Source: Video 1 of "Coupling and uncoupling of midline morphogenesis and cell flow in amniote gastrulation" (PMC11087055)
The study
The authors live-image whole chick embryonic discs in culture, from before the primitive streak (the earliest midline structure) forms until stage HH3. They perturb signalling, cell division or axis induction to ask how tissue-scale cell movement relates to streak formation.

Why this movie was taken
It compares a control embryo (top row, control-GFP) with one expressing ΔDEP-GFP (bottom row), a dominant-negative Dishevelled lacking the DEP domain, used to suppress Wnt/planar cell polarity signalling. Embryos were electroporated at pre-streak stage X-XII. Lissamine-tagged oligo (called red in the caption, labelled magenta in the frames) marks epiblast cells; cyan is GFP from the expression vector, marking cells that carry it. Left panels: bright field with fluorescence and tracks; right panels: Imaris tracks alone on black. Track colour follows the time bar at lower right of each panel. Spinning disk confocal, 4x objective; images were acquired every 3 min, but the interval between frames of this file is not stated. Scale bars 300 µm. Embryo orientation is not labelled in the frames.

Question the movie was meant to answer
How do epiblast cells move across the disc over time, and does this differ between control and ΔDEP-GFP embryos?

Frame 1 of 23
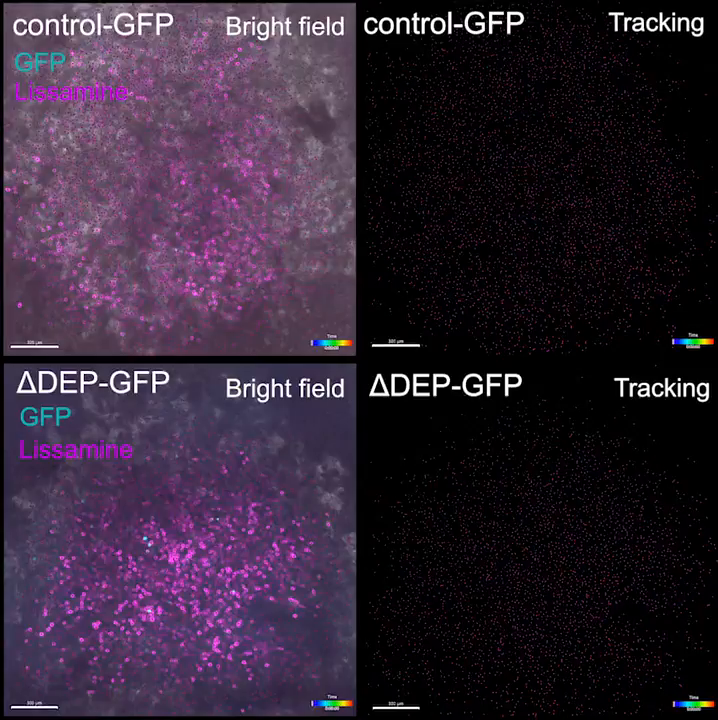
Each embryo here is a flat disc whose upper layer, the epiblast, is a one-cell-thick epithelium that gives rise to the embryo proper. In chick embryos generally, epiblast cells begin to flow before and during streak formation in two counter-rotating whorls, the "polonaise" movements: they converge on the posterior midline, run forward along it and curl outward. Neighbour exchange, oriented by Wnt/planar cell polarity signalling through Dishevelled, is thought to help narrow and lengthen the posterior tissue into the streak. The DEP domain helps Dishevelled work at the membrane in this pathway, so ΔDEP should compete with the normal protein. The experiment asks whether large-scale flow persists when that polarity is weakened.

At this moment both epiblasts are at their starting state. Lissamine marks many scattered cells in each disc, unevenly, so delivery was mosaic, and no streak-like midline condensation is evident. GFP is barely detectable in the control and limited to a few cells in the ΔDEP embryo; the expressed proteins have probably not yet accumulated, so the block may still be weak. The thousands of tracked positions are isolated points without tails, so they give no direction of movement yet, and the embryonic axis cannot be assigned.

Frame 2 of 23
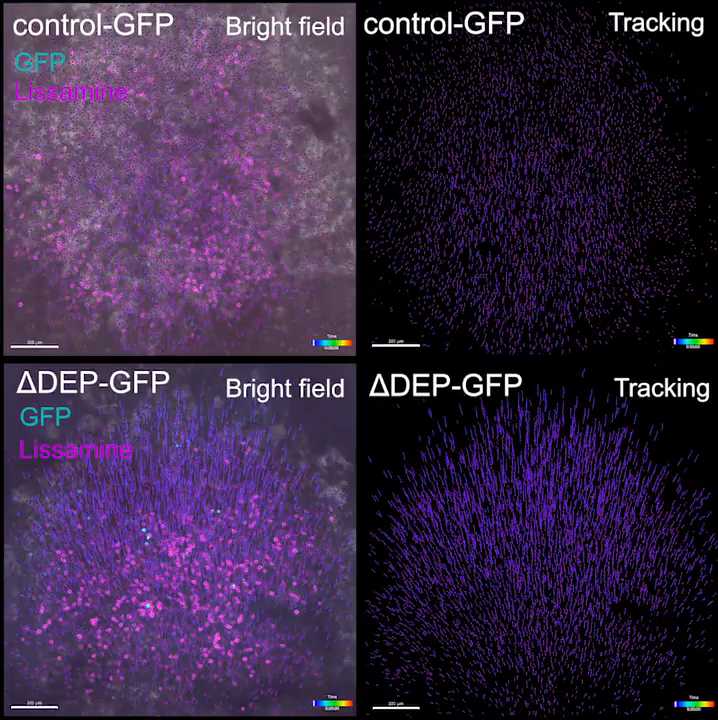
Epiblast cells in both discs are now moving as coherent sheets, with neighbours sharing direction and speed, as expected of cells joined in one epithelium. In the ΔDEP embryo, Lissamine-marked and GFP-positive cells shift toward one edge, and their tracks fan outward, reaching roughly 100 µm near that edge but staying much shorter on the opposite side. This gradient suggests the sheet is expanding, probably as its margin spreads. Drift of the whole disc could add a common displacement but would not alone produce the fan.

Control cells have moved less: their aligned tracks are short, longest in the central and lower-central disc, while cells along one flank have barely moved. Neither embryo shows paired whorls or a streak.

The larger displacement cannot yet be credited to ΔDEP. GFP is clear in only a few more cells, so the block is probably still sparse, and embryo stage or drift could explain the difference.

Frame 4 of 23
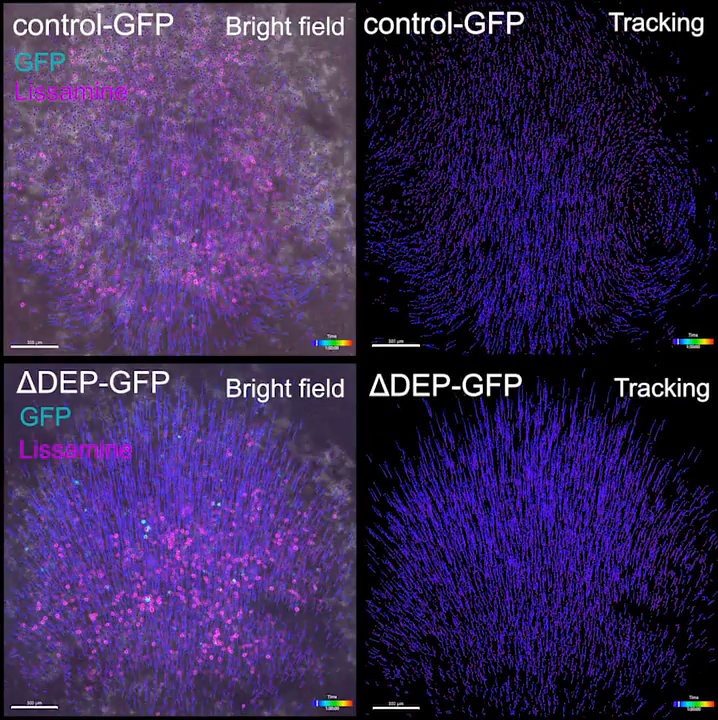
Control epiblast cells are now organizing into the large-scale circulation expected before streak formation. Along one flank their tracks close into a whorl, and the poorly moving cells noted earlier lie near its center, so they probably marked a still point in the flow. Cells on the opposite flank trace a weaker, open arc. Both sides curve into a central stream that runs along one axis, consistent with emerging polonaise movements. Marked cells show its direction: beside the end where the flank streams meet they shift inward, while central cells move away from that end at roughly 40 µm per hour. That end is probably posterior, though no streak is evident.

ΔDEP cells still show a nearly straight fan without whorls. Their GFP- and Lissamine-marked cells advance only about another 50 µm, so much of the fan records early displacement, perhaps sheet expansion or settling in culture. Since GFP remains sparse, delayed staging is as plausible as impaired polarity for the missing circulation.

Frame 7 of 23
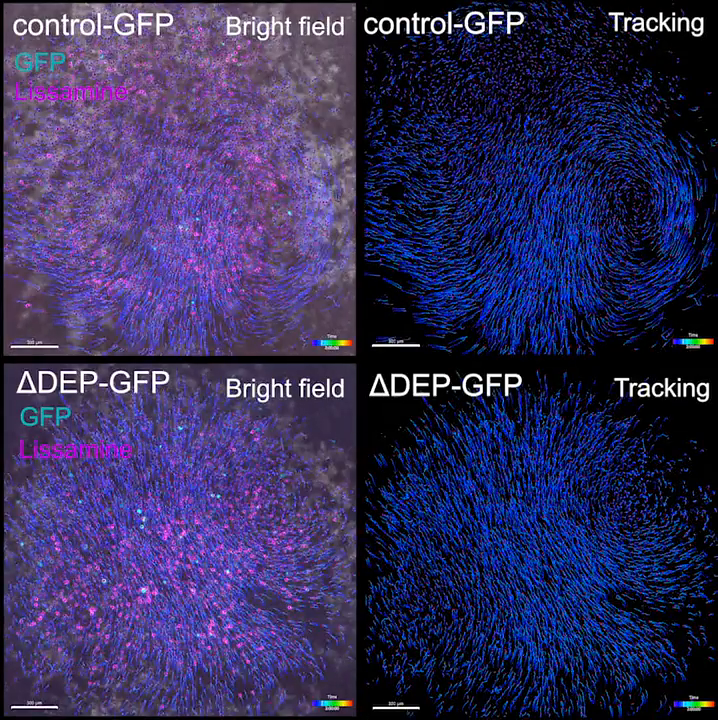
Control epiblast cells have extended their circulation to both flanks. The established whorl has widened, and tracks on the opposite flank now curl around a second still point. Marked cells on the lower flank shift inward, while GFP-positive midline cells move away from the lower edge. That edge is therefore probably posterior, with cells converging there and streaming forward. Cells at the far end move little, so the flow has not engaged the whole disc.

ΔDEP cells are leaving their straight fan and beginning to rotate. Tracks on one flank shorten, then curve around a new slow center, with a fainter slow region diagonally opposite. Between them, GFP-positive cells advance along an oblique stream, so this embryo's axis probably lies at an angle. The missing circulation noted earlier was at least partly a delay, and the early fan was probably a separate, transient displacement.

Detectable GFP remains sparse, so this onset does not yet show that circulation survives a strong polarity block. Neither embryo has an evident streak.

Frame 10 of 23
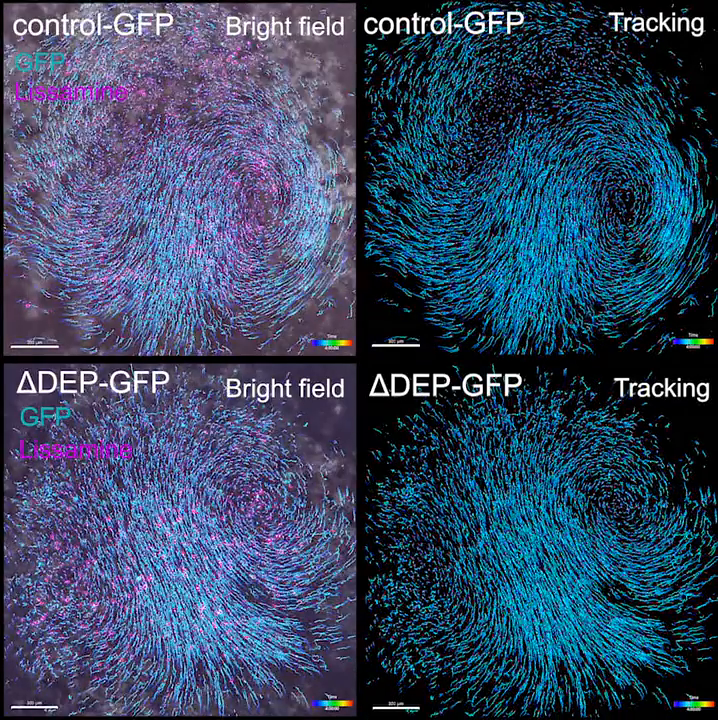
Both epiblasts are now circulating more strongly, as expected if posterior convergence and forward streaming drag the connected sheet into return flows. In the control, one whorl has strengthened around a stable still point. Cells on the opposite flank, including the far outer region that was slow before, now sweep in a broad arc around a slow area and feed back toward the central stream. This makes the pair of polonaise flows more complete, though still lopsided.

ΔDEP cells have closed a clear whorl on one flank, with Lissamine-marked cells near its slow center. The opposite flank still shows short, disordered tracks, and the oblique stream between them has become denser and more coherent. Circulation is therefore catching up, which favors delay over loss.

Each track now covers only about the last two hours, so its length reports recent movement. The ΔDEP fan, which came mostly from displacement in the first hour, has accordingly dropped out. Track overlay now hides GFP, leaving the strength of the block unknown. No streak is evident.

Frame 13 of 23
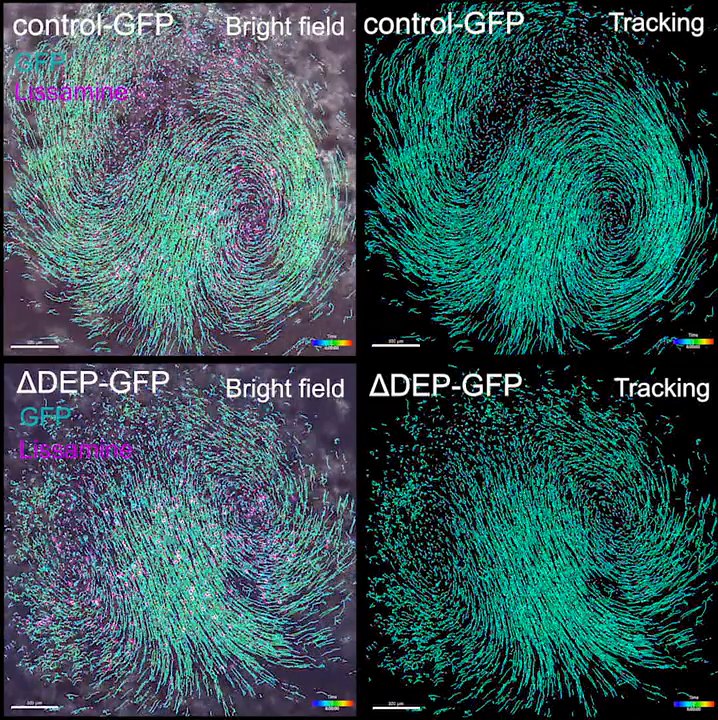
Control epiblast cells are now circulating as one connected sheet, with nearly the whole disc engaged. Tracks have lengthened on both flanks, most clearly in the outer cells of the weaker side, which join a long sweep past their slow region. The stronger whorl's still center has stretched along the axis and shifted about 100 µm toward the presumed posterior edge. Stronger posterior convergence and forward streaming could shear the whorl this way, but a still point that moves while each track records about two hours would also look stretched. Tracks alone cannot show whether neighbour exchange drives the flow.

ΔDEP cells keep a dense, coherent central stream, now less oblique, and cells on the previously disordered flank begin to curve around a second slow area. Flow is therefore becoming two-sided, but the first whorl has loosened as its center starts to shift, and cells at the far, probably anterior, end have slowed to short, poorly aligned tracks. Circulation persists but at this point recruits the periphery less than in the control. Weaker polarity could reduce the driving force, yet staging or uneven expression could also explain this. No streak is discernible beneath the tracks.

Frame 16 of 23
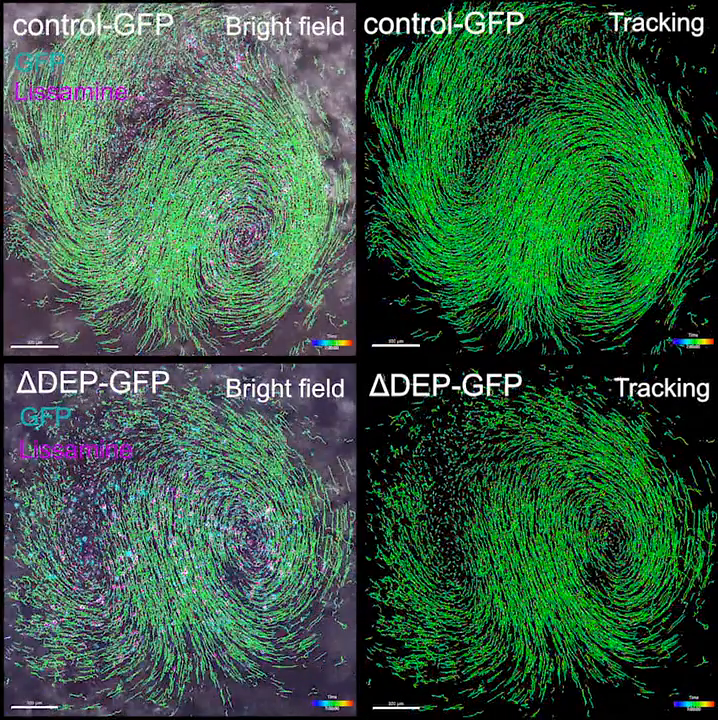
ΔDEP epiblast cells have now drawn most of the disc into circulation. Anterior and outer cells that made short, disordered tracks progressively align into long arcs, and the loosened whorl closes again, wider than before. On the opposite flank, posterior cells curve more consistently around a slow region, though cells within and anterior to it still move little.

More GFP-positive cells are discernible in the ΔDEP disc, including in that slow flank and the central stream. Flow therefore continues with expressing cells present, but expression is mosaic, so unaffected neighbours could drive or carry them. The slow flank need not reflect the block, since the control is lopsided too.

In both embryos the stronger whorl's center shifts posteriorly, by about 110 µm in the control and 160 µm in the ΔDEP embryo, and the control's regains a rounder form. Return flow is probably being drawn toward posterior convergence. Control cells next to the posterior edge enter a tighter stream. The ΔDEP stream narrows less and stays broader, as weaker neighbour exchange might produce, although its cells advance about as fast as the control's. No streak is discernible.

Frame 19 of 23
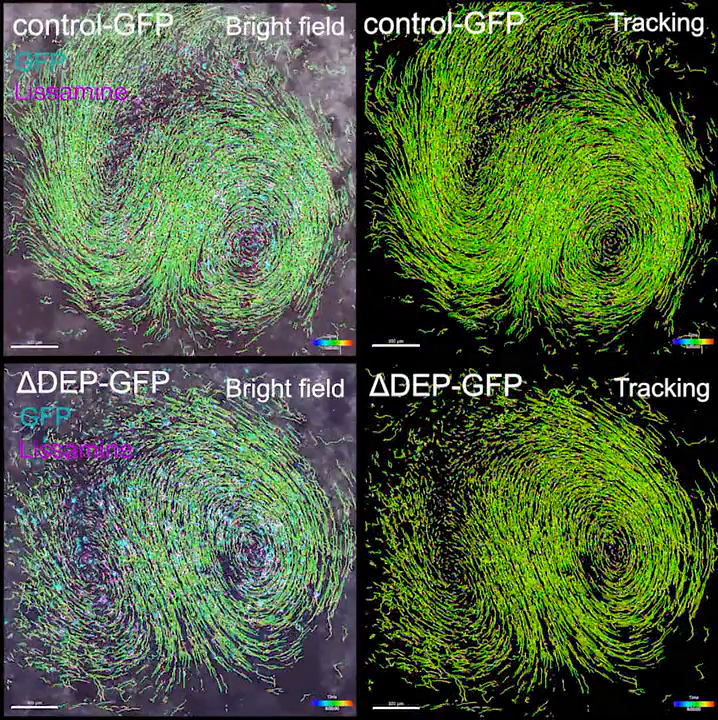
Epiblast cells in both discs keep circulating in two opposed whorls, and the pattern is now consolidating. In the control, cells from the two flanks meet in a narrower, sharper stream at the presumed posterior edge, and the tracked population draws inward there. Both still points shift posteriorly, and the weaker flank's arc bends more tightly around its slow region. Posterior tissue is probably still narrowing across the midline and extending forward, pulling lateral cells in behind it.

ΔDEP cells now close their stronger whorl into nearly concentric rings, and posterior cells on the slow flank trace longer arcs. GFP is more visible in the stream, the whorl and the slow flank, so expressing cells clearly take part in large-scale flow. That argues against an outright requirement for this Dishevelled function, although unaffected neighbours could still carry them. The ΔDEP stream remains broad where the control's tightens, consistent with weaker convergence but also with delayed staging. No streak can be made out beneath the tracks.

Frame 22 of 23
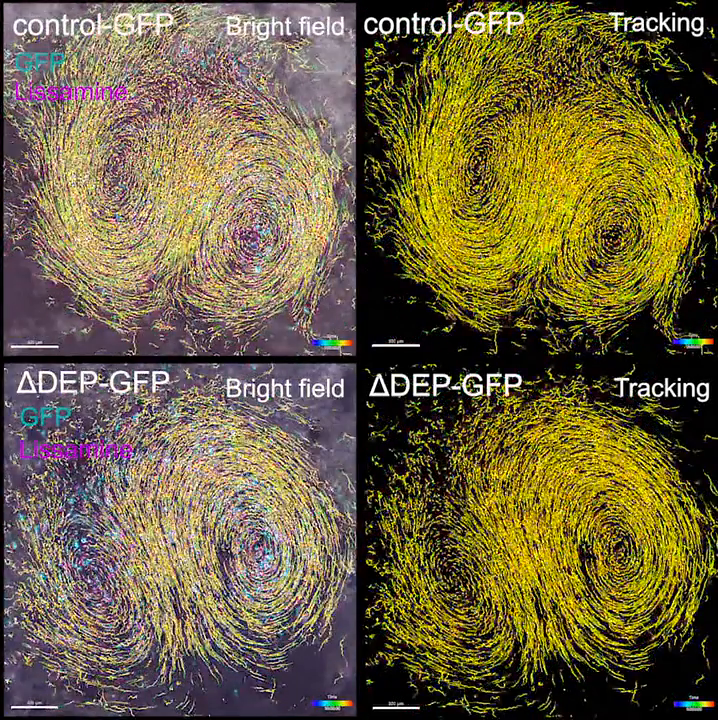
Both epiblasts have now completed the paired polonaise circulation, with each flank closing its own whorl. In the control, cells on the weaker flank no longer just bend around an elongated slow region; they trace nearly concentric rings around a compact still point. The two whorls meet at a sharp posterior cusp, where lateral cells turn into the midline stream. The posterior shift of the control centers has ended, and the stronger one has moved back by about 60 µm.

ΔDEP cells on the slow flank progressively curl into a second whorl, smaller than the one opposite, with GFP-positive cells around its center, while the opposite whorl stays stable. This second whorl closes over the same interval as the control's and its rings are about as well ordered, so its late closure is no sign of a block on that flank. Cells anterior to it still make short, poorly aligned tracks, and the central stream remains broader than the control's. Convergence may be weaker, but mosaic expression and staging remain alternatives. The tracks still hide any streak, so flow alone cannot show whether one has formed.

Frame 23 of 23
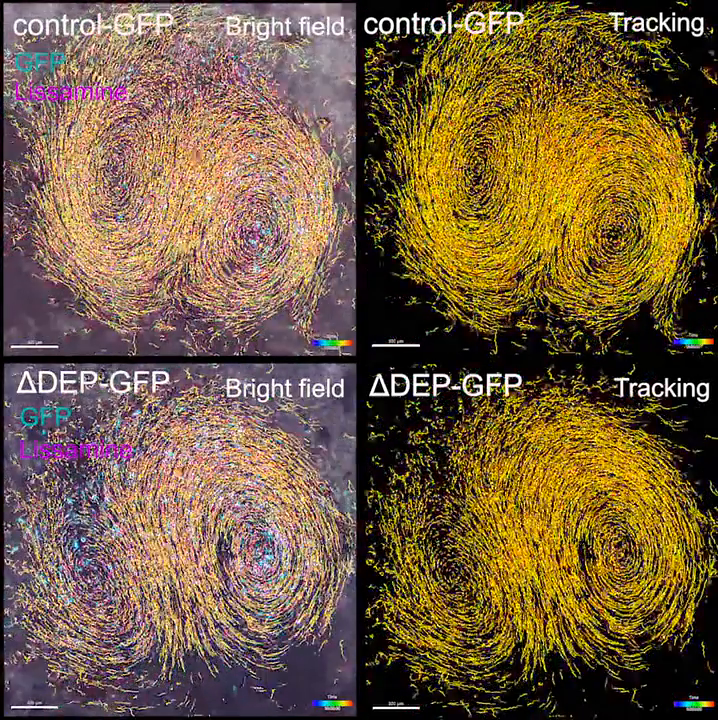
Both epiblasts hold the same paired circulation over this short interval. In each disc the two still points stay nearly in place, neighbouring cells remain aligned around them, and the midline streams keep their courses. The shift in track colour only marks later time, not faster flow. Because the tracks cover recent movement, this stability suggests that cells keep travelling through a steady flow pattern, probably sustained by continued posterior convergence and forward extension.

ΔDEP cells keep a smaller whorl on the slow flank than opposite it, and cells anterior to it still align poorly. GFP-positive cells lie near both whorl centers, so expressing tissue remains part of the flow. In this embryo, then, ΔDEP expression is compatible with two-sided circulation. It began later than in the control, but its second whorl closed over the same period, and its posterior stream stayed broader. Polarity may therefore affect convergence more than circulation itself, but one mosaic embryo cannot separate this from staging or rescue by unaffected neighbours. Streak formation remains unresolved beneath the tracks.

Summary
The epiblast is a connected epithelial sheet, so convergence at its posterior edge and forward movement along the midline probably pull lateral cells into return flows. By the clock beside the time bar, frames are about 30 min apart. Control cells began circulating on one flank by 1.5 h (frame 4) and curved on both by 3 h (frame 7). By 6 h (frame 13) nearly the whole disc took part. The posterior stream narrowed by 9 h (frame 19), and the second whorl closed by about 10.5 h (frame 22).

ΔDEP cells first shifted in a fan, mostly within the first hour, perhaps from expansion, settling or drift. They began rotating at about 3 h (frame 7) and closed one whorl by 4.5 h (frame 10). It loosened at 6 h, recovered by 7.5 h, and was joined by a second whorl at about 10.5 h, as late as in the control. At 11 h (frame 23) both patterns persisted. Tracks hid any streak.

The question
Partly answered. Control epiblast cells move from weak, aligned displacement into paired polonaise whorls flanking a midline stream (frames 4, 7, 13, 19, 23). ΔDEP cells reach the same basic pattern, with midline cells advancing at a similar 60–80 µm per hour from 4.5 h on, apart from the control's slower start, so large-scale circulation is not abolished in this embryo. They differ in an early fan (frames 2–4), later onset of circulation (frames 4–7), weaker alignment anterior to the second whorl, and a broader posterior stream (roughly 500 against 250 µm late on). These differences fit weaker convergence, but also staging or embryo-to-embryo variation. Earlier work is divided: one study found that mutant Dishevelled left the flows intact, while another found that ΔDEP reduced convergence and partly blocked the streak (both reviewed in PMC7511600). The DEP domain also serves Wnt/β-catenin signalling in mammalian cells (PMC5574038), so an effect need not be purely planar polarity. GFP expression is mosaic and its time course is partly hidden by tracks, one embryo represents each condition, and neither Dishevelled activity nor neighbour exchange is measured. The movie cannot show how flow relates to streak formation.

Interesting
1. The weaker whorl lies on the same side of both discs as mounted. If they are mounted posterior-down like the axis-labelled controls, the stronger whorl is on the embryo's right. In four other control embryos the flow ended right-dominant (PMC11831138), so this may be the same early left-right bias, persisting under ΔDEP. Oblique mounting or chance remain possible with two unlabelled embryos. Scoring many ΔDEP embryos with known orientation would test it.

2. The stronger whorl's center shifts about 260 µm (control) and 300 µm (ΔDEP) toward the presumed posterior edge between 4.5 and 9 h, then stops, and the control's moves back by about 60 µm. Four published controls showed no significant drift of vortex centers (PMC11831138), so this may be particular to these embryos. The balance between posterior pull and tissue resistance may be changing. I am fairly sure of the shift, less of the cause. Velocity and strain maps, with local laser cuts or posterior myosin inhibition, could test this.

3. ΔDEP cells anterior to the second whorl stay poorly aligned, with GFP-positive cells nearby (frames 19–23). Local polarity loss could reduce coordination, or this could simply be slow tissue where tracks hide GFP less. Confidence is low. Comparing alignment and neighbour exchange against per-cell GFP, including ΔDEP patches among normal cells and the reverse, would separate local effects from passive carrying.

